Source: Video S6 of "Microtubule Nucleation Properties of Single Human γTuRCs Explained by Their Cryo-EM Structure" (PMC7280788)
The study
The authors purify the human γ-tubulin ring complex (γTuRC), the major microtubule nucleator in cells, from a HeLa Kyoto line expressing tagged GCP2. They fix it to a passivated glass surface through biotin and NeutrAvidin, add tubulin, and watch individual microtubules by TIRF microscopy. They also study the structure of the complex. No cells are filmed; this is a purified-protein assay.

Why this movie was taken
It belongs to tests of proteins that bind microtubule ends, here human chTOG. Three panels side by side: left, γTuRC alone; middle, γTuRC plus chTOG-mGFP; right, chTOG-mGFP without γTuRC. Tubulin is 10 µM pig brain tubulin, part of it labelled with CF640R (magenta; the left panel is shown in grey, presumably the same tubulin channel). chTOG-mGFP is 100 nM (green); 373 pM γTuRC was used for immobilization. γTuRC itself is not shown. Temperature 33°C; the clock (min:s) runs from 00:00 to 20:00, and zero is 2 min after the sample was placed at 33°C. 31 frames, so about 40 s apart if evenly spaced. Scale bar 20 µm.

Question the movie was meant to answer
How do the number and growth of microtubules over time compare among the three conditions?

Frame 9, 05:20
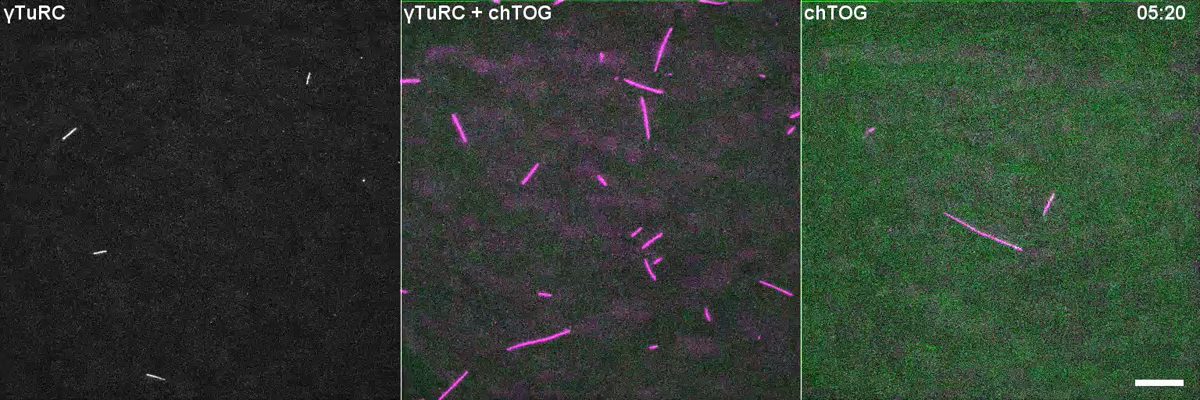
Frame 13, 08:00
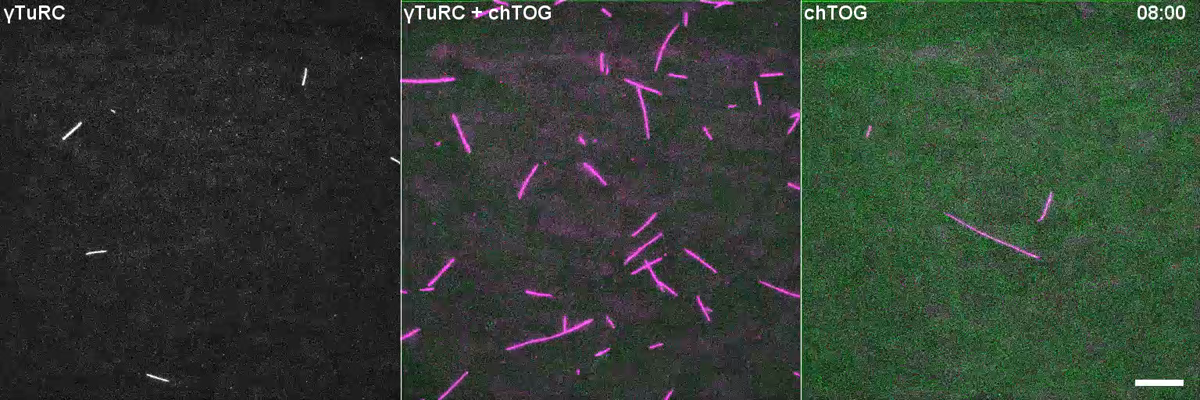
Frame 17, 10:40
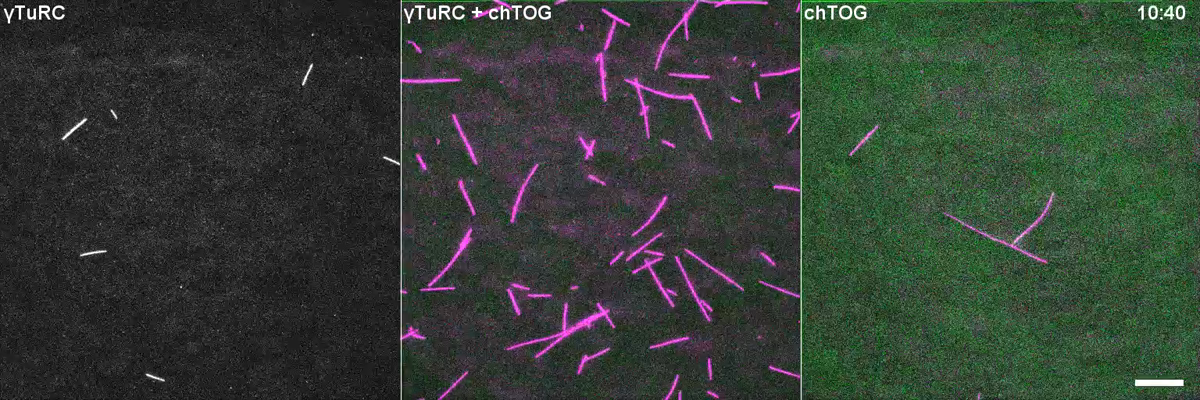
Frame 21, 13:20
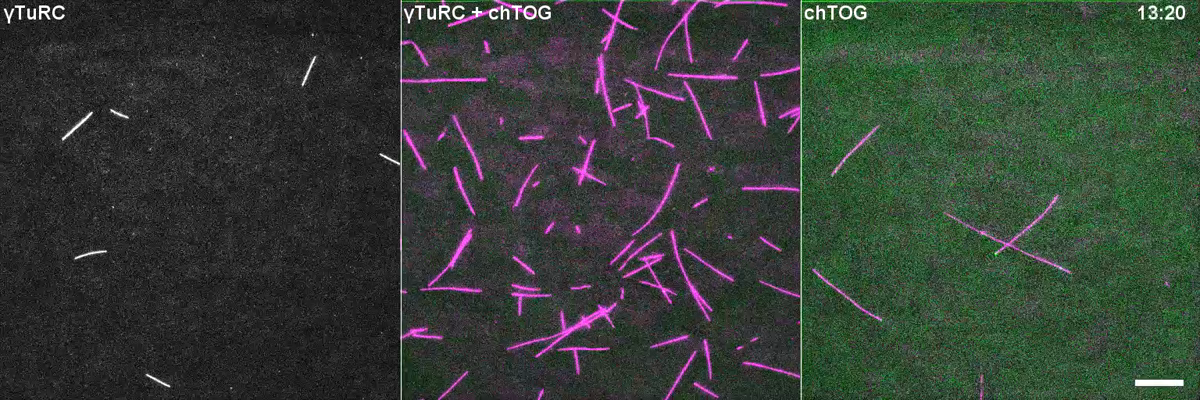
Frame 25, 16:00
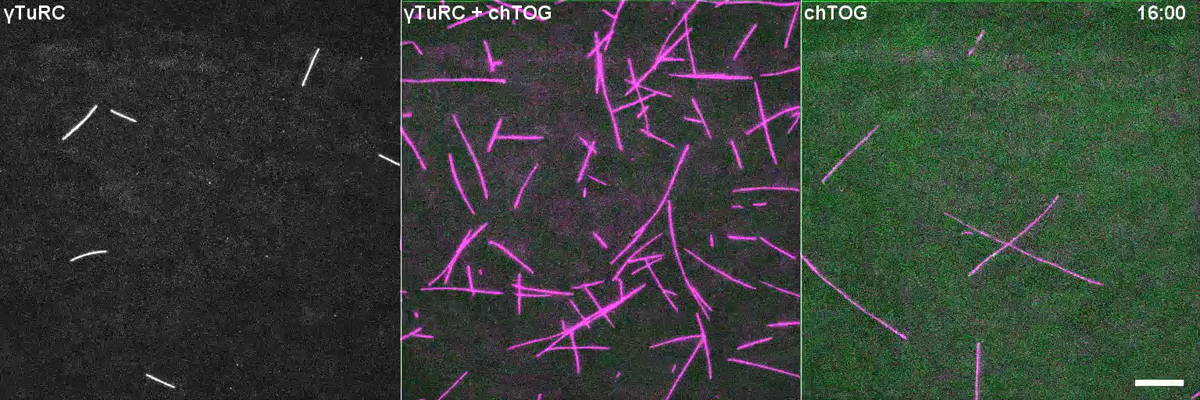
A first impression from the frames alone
Several microtubules repeatedly collapse but are rescued within about 3-6 µm of the same fixed end. Seen: the horizontal microtubule fell to about 5 µm at 05:20 and again to about 5 µm at 08:40, its other end staying put, then regrew both times. The T-filament fell from about 11 to 3 µm at 11:20 and from about 14 to 4 µm at 15:20, regrowing in the same direction. The crossing partner was cut to roughly 5-7 µm around 10:00, 16:00-16:40 and again at 20:00. Known: shrinkage is much faster than growth, so without rescue a 40 s interval would often erase the rest. Inference: the stretch near the anchored end may favour rescue, through a lattice defect or GTP-tubulin island, a surface contact, or chTOG acting near the γTuRC cap. Some cases could instead be complete loss followed by re-nucleation from the same template. The notes describe single rescues but not this recurrence.

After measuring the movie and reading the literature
Shrinking microtubules regrow from stumps, no anchor zone
Five of nine traceable repeat-collapsing microtubules shrank back to nearly the same length each time and four did not, and rescues across the field show no preferred zone next to the anchored end once the first reader's own examples are set aside.

What came out against the idea comes first. The suggested rescue zone near the anchored end is not supported. Setting aside the three microtubules chosen because they recur, 4 of 18 partial collapses end 3-8 µm from the anchor, where constant rescue probability predicts 4 (range 1-8), and none ends in the last 4 µm. The excess seen when those three are included, 11 of 25, is therefore a product of selection. About ten other microtubules vanished whole within one interval, though some may have detached.

The seen events are real. The horizontal microtubule falls to 6.0 and 5.5 µm, the T-filament to about 4 µm twice, and the crossing partner to 7.4, 6.6 and, in the final frame, 6.0 µm. The anchored end stays put and there is no drift or repeated frame. For the horizontal and crossing microtubules this is rescue rather than re-nucleation: growth is about 2.3 µm per 40 s, too slow to rebuild the stump in one interval. In the crossing one, dim proximal lattice beside bright new lattice suggests old polymer survived.

A narrower possibility is recurrence at each microtubule's own site. Of nine microtubules that collapse repeatedly and can be traced, five return to nearly the same length and four do not. Allowing for 40 s sampling, the spread is lower than chance (p 0.002 or less). It is p 0.001-0.017 without the reader's three and p 0.04-0.17 for the four that remain when the two other repeaters are also removed. The list is post hoc and hand-made, some minima are shrinkage still in progress, and one repeat lies in a stalled stretch. In mmc6, none of six collapsing microtubules shows a second collapse in the sampled frames, though three collapse too late to tell.

The cause is untested. No chTOG peak marks the stump position in two microtubules, at display quality. Single rescues occur without chTOG. Swinging stumps argue against a lasting second contact.

The paper's chTOG plots, Fig. 4 and Fig. S3, do not address rescue; its EB3 kymographs show similar shrink-and-regrow steps. Rescue at engineered lattice islands is known (PMC3260198). Missing test: every microtubule scored blind in the original recordings, taken at 5 s per frame. It cannot be run on this movie.

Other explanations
1. General rescue zone 3-6 µm from the anchor (under 5%). Against: 4 of 18 versus 4 expected, 0 of 18 in the last 4 µm; one microtubule repeats at 21 µm.
2. Microtubule-specific lattice defect or GTP-tubulin island (15-20%). For: 5 of 9 repeat, low spread p values. Against: 4 of 9 do not; post hoc hand list excluding crossed microtubules; agreement tighter than 40 s sampling allows; no marker for the site.
3. Selection plus coarse sampling creating apparent recurrence (about 75-80%). For: the zone excess vanishes without the reader's examples; some stumps are shrinkage in progress. Against: some low spread persists in microtubules the reader did not choose.
4. Loss and re-nucleation (under 5% for H and C): 5-7 µm cannot regrow in one interval. Less excluded for T, base hidden.
5. Lasting second surface contact (under 10%): C swings from 3.97 to 3.61 rad after rescue, H also swings. Transient contact not excluded. (402,42) is bent near its stump tip, so a local contact or bend is possible there.
6. Crossing microtubules: H and C have free tips at collapse; the late stump of (757,76) ends close to a crossing. Not scored throughout.
7. chTOG at the site: green along C and H is 64-93 with no consistent peak at the stump position; display-level, noisy. Single rescues occur without chTOG, so it is not required.
8. Photodamage: bleaching seen, effect untested.

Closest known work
PMC3260198 (opened) is nearest: built-in GMPCPP-containing islands stop shrinkage at their location, rescue at island end in 52 and within it in 23 of 90 events, 15 passing through; no rescue seen in the GDP extension; median shortening 0.49 µm/s. Same: rescue tied to a lattice site. Differs: engineered, marked islands, seeds, EB1, no γTuRC or chTOG. PMC7280784 (opened): laser damage and CLASP repair; its introduction says GTP-tubulin islands promote rescue, citing earlier work. PMC13229199 (not opened, abstract): spastin-made GTP islands promote rescue. PMC7338055 (not opened, abstract): Xenopus γTuRC nucleation. Left as new, if real: repeat rescue at one unengineered site on individual γTuRC-anchored microtubules, which rests on few cases here.

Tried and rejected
Anchored-end zone: rejected after removing reader-chosen microtubules; my first scoring had suggested a 4-8 µm excess (9 rescues, 0.19 per µm). First recurrence test (p<0.001 for 8, 0.0004-0.005 without the reader's three) ignored 40 s sampling and omitted (757,76); the corrected test is weaker. Automated loss detection alone: many hits are pivots. Automatic tracing overruns at crossings (37-47 µm) and lost (757,76) after frame 27. Comparing collapse rates across movies rejected: conditions differ and pivots contaminate; the left panel's zero rests on about six short microtubules.

